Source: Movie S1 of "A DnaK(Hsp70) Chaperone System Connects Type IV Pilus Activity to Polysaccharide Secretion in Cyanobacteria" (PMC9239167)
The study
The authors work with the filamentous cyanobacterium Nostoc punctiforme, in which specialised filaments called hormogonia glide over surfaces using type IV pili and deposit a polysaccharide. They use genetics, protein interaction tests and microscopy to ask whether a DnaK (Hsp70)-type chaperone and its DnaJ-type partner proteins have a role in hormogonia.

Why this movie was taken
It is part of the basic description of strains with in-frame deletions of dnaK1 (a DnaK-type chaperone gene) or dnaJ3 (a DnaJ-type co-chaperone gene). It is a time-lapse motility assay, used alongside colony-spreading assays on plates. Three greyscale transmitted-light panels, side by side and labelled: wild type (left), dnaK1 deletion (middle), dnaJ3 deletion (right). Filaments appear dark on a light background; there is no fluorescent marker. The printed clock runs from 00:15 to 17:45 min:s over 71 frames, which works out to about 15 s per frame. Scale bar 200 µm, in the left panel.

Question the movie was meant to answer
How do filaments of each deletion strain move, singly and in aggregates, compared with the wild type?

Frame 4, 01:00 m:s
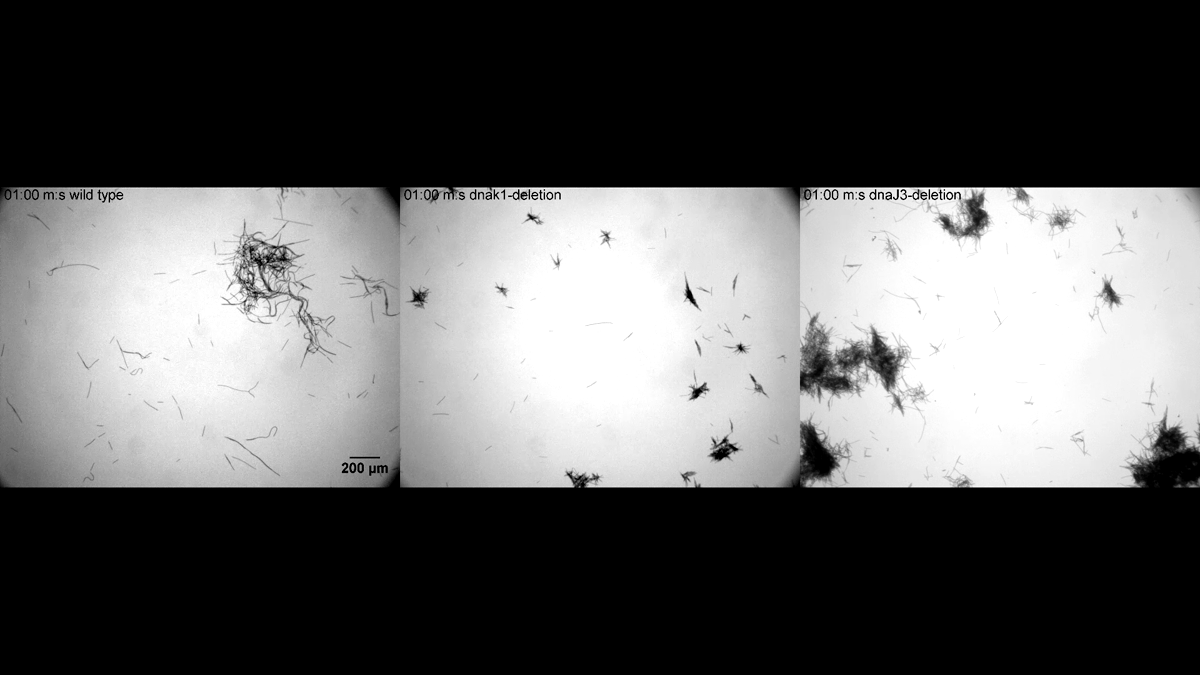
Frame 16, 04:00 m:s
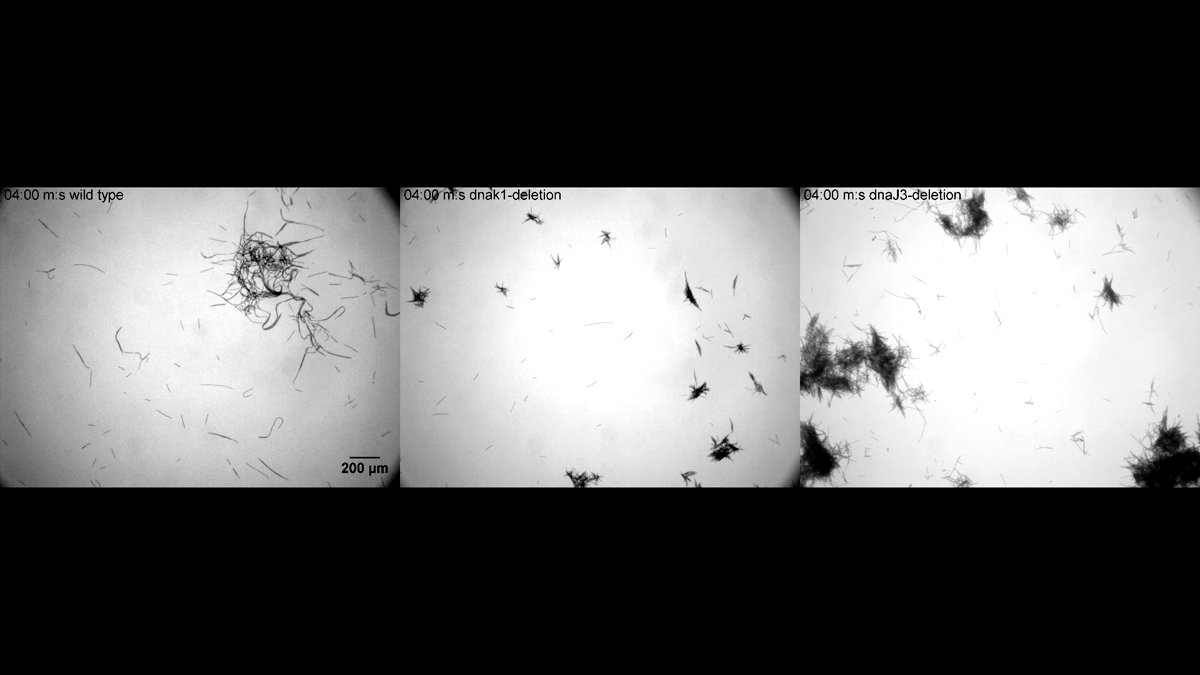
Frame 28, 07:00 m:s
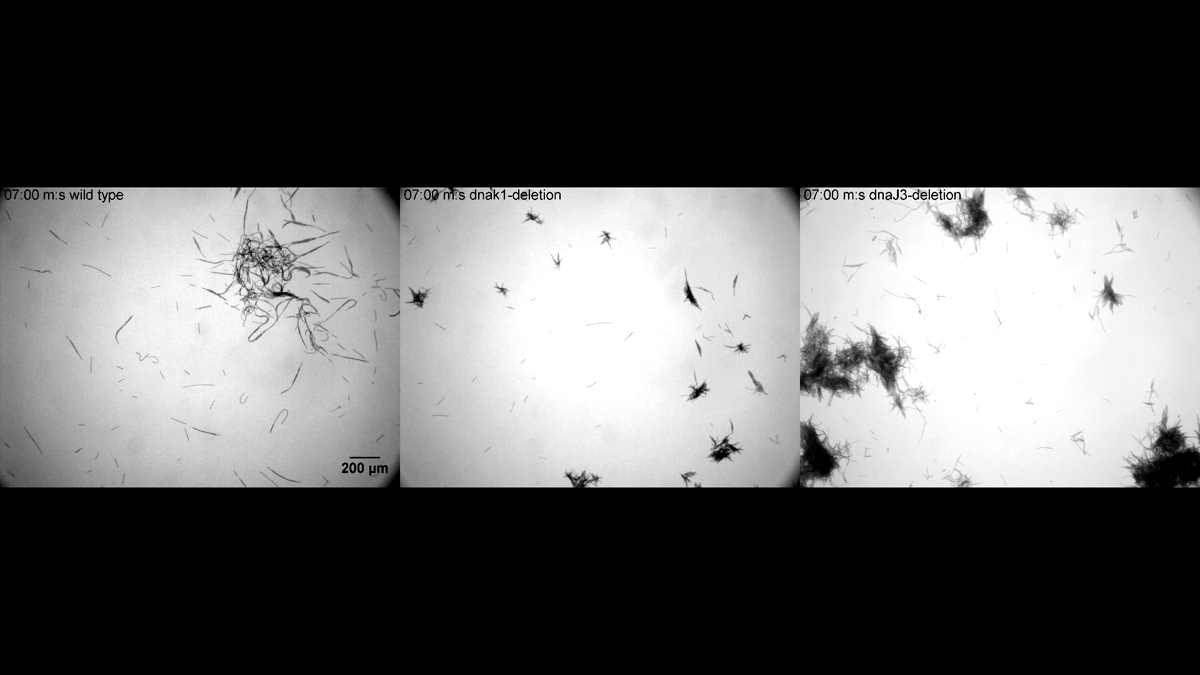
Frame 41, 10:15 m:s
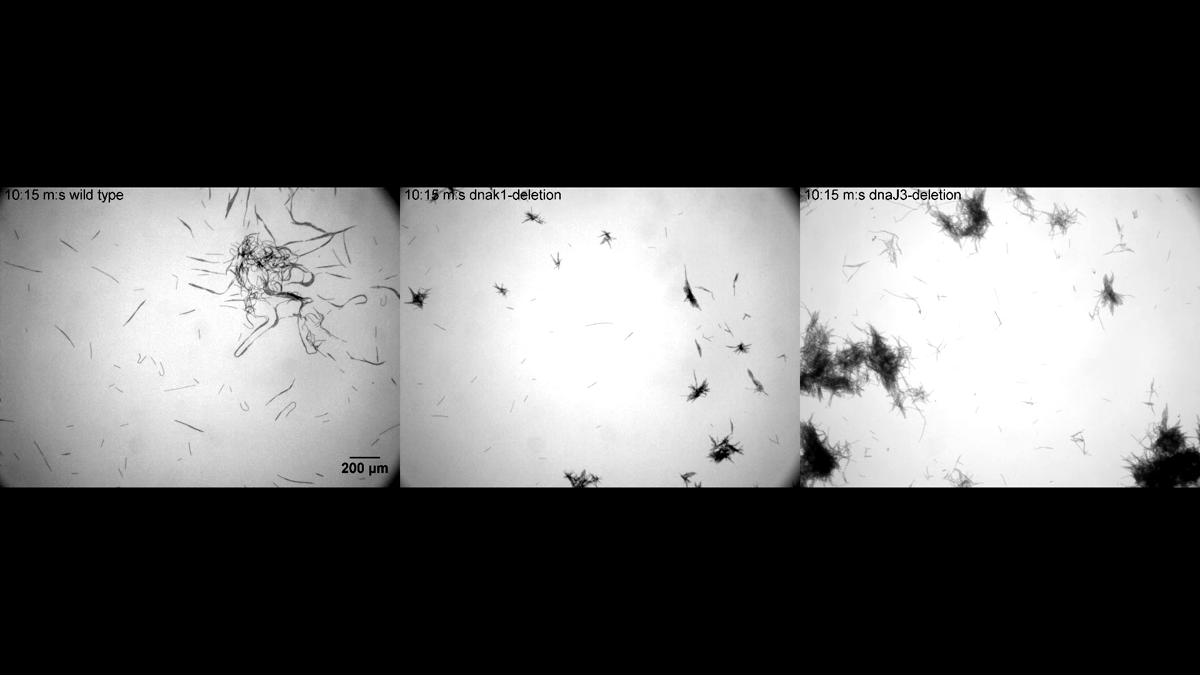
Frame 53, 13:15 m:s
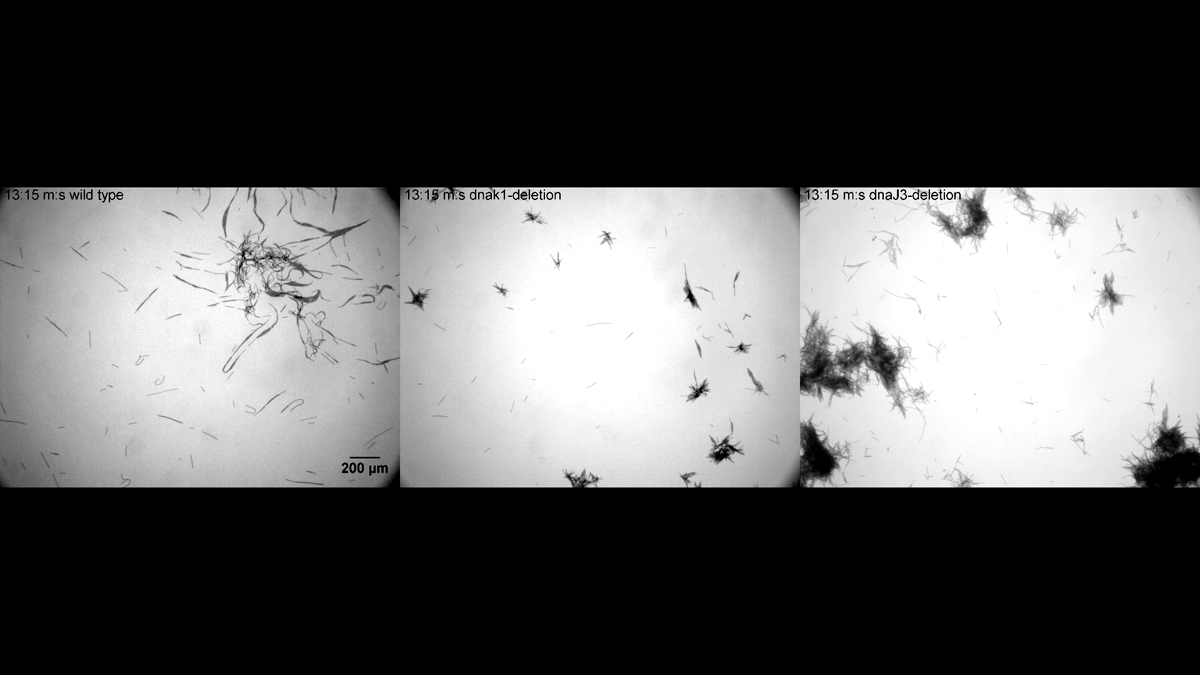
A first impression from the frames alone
Mutant clumps lengthen along filament axes with a delayed, non-monotonic time course. Seen: mutant singles stay put, yet spindles lengthen and the isolated dnaJ3-deletion clump opens from a compact tapered shape into separated lobes. The notes record little change in the first minute, more change from about 4 to 10 minutes, then slowing. One spindle extends mainly at one end. Inference: passive relaxation of a strained clump should usually be fastest at the start and then decay. A slow start followed by axial extension fits active sliding between touching filaments, as when oppositely directed filaments push a bundle longer. One-sided growth could reflect unequal numbers of filaments pointing each way. The intervals were measured on different structures, so the time course is provisional.

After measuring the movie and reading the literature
Clumps of stranded mutant filaments actively rearrange
In two bacterial mutants whose lone filaments barely move, 5 of 7 measured clumps spread over about 10 to 18 minutes, with different starting times and by movements that look like filaments sliding along their own length rather than a clump simply relaxing.

The tests that would settle the cause, a pilus-less or killed strain in this assay and a view of filament direction inside clumps, are not available. There is one movie and one field per strain.

Nostoc hormogonia glide using pili and a secreted polysaccharide. Both deletion strains keep surface pili but make little polysaccharide. Lone mutant filaments are nearly still, with median speeds below 0.5 µm/min, while the same tracking finds 27 µm/min in wild type. The reader's claim is that clumps nevertheless lengthen after a delay.

Expansion is real in 5 of 7 well-isolated clumps. The isolated dnaJ3-deletion clump gains 28 to 41% in area and opens into lobes while its light absorption stays level, so filaments are rearranged, not added. One dnaK1-deletion spindle pushes its upper tip 63 µm while the lower one does not extend. But lengthening is not general: one spindle loses area and shifts, another sorts itself into a dense packet, and the largest masses hardly change outline.

The delay is partly right. A sigmoid beats a decay from frame 1 in the clearest clumps, but starting times differ between clumps and between lobes of one clump, and one clump starts early. There is no shared time course.

The delay by itself says little about cause, since slow release or settling under a cover slip could produce it. Direct evidence for active sliding is stronger: one lobe draws in before it pushes out, and one dnaK1-deletion filament beside a bundle sits still, slides 32 µm along its axis at constant length at about 9 µm/min, and stops with its tail near the contact after a small slip back. It is tempting to say that contact restores gliding. The overlay argues against that simple rule: about nine small touching groups never move. Dense side-by-side packing, or polysaccharide held in clumps, remains possible and untested. So does the reader's idea of opposed filament directions, which this magnification cannot show; spindle E looks more like transport one way.

The source paper already says that movement occurs within large aggregates but rarely for individuals. The nearest outside results are a Nostoc mutant that spreads as a mass with polysaccharide concentrated in clumps and group motility in Myxococcus. What remains new is modest: the rates, the staggered and self-arresting expansion, and one start-and-stop slide.

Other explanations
1. Elastic relaxation as main cause (about 7%). For: late slowing. Against: exponential from frame 1 loses in all 4 clearest clumps, one lobe retracts first, one filament translates. The delay alone is weak evidence: slowly released adhesion would also delay relaxation.
2. Flattening or wetting between agar and cover slip as main cause (about 12%; some contribution likely). For: the group's later protocol uses agar under a cover slip; three dnaK1- clumps lose about 13-18% optical density as they expand, though saturated cores also give this. Against: biggest masses hardly spread, lone filaments stay put, movement is axial.
3. Growth (under 1%): minutes only, density nearly flat in the isolated dnaJ3- clump.
4. Focus, drift or compression (under 2%): small drift and still neighbours; onsets off the refresh frames.
5. Opposed-polarity sliding, a sub-version of the best explanation (about 30%): fits sorting of spindle B; polarity not visible. Spindle E, gaining at one end and losing at the other, looks more like same-direction transport.
6. Shared trigger at start of recording: would give a common onset; onsets differ.

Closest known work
PMC9239167 (opened, source): same strains, says aggregates move and individuals rarely do. Left as new: the kinetics, staggered onsets, retraction before extension, the one start-and-stop slide.
PMC11351039 (passages read), nearest outside: N. punctiforme fraI mutant spreads as collective masses; polysaccharide abundant in dense aggregates but rare around dispersed filaments, which the authors link to moving as a mass. Differs: single filaments still move; no clump kinetics in the passages read.
PMC4731782 (passages read): Myxococcus pilus motility on agar is a group behaviour needing exopolysaccharide. Same principle, different organism, no bundle sliding.
PMC11407516 (passages read): ebsA deletion abolishes pilus extension and motility; a suitable missing control, clump behaviour not described.
PMC12188702 (passages read): crtB deletion non-motile; assay details and conditioned-medium test.
PMC6495340 (passages read): sigma factor mutants without individual motility, one of them aggregating.
PMC11578882 and PMC12286601 (passages read): bundles and gliding in motile cyanobacteria.
PMC4561352 (not opened, abstract): individual and group-coordinated motility of Oscillatoria-like filaments.

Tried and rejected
The first version claimed that filaments slide where they touch and stop at the contact. A check of small groups found about 9 touching groups that stay still, so that rule is withdrawn; it rests on 1 event. The automatic moved/unmoved score in that check was not usable as a count: flagged objects were mostly faint or shifted by about a pixel, and the single/multi classes were unreliable (flagged 'single' 2 of 6 and 1 of 8, 'multi' 9 of 24 and 9 of 22), giving no clear difference, so the group count is by eye. 
That the filament started when the bundle tip first bridged the gap was not shown: gap density did not rise at onset. 
Axis lengths for spindles B and E depend on threshold. Smoothing of clump outlines is not general (fell clearly in clump D and the small star only). A check thresholds failed on three dnaK1- traces and were replaced by checks. Lagged-difference curves share bumps with empty areas and were not used.

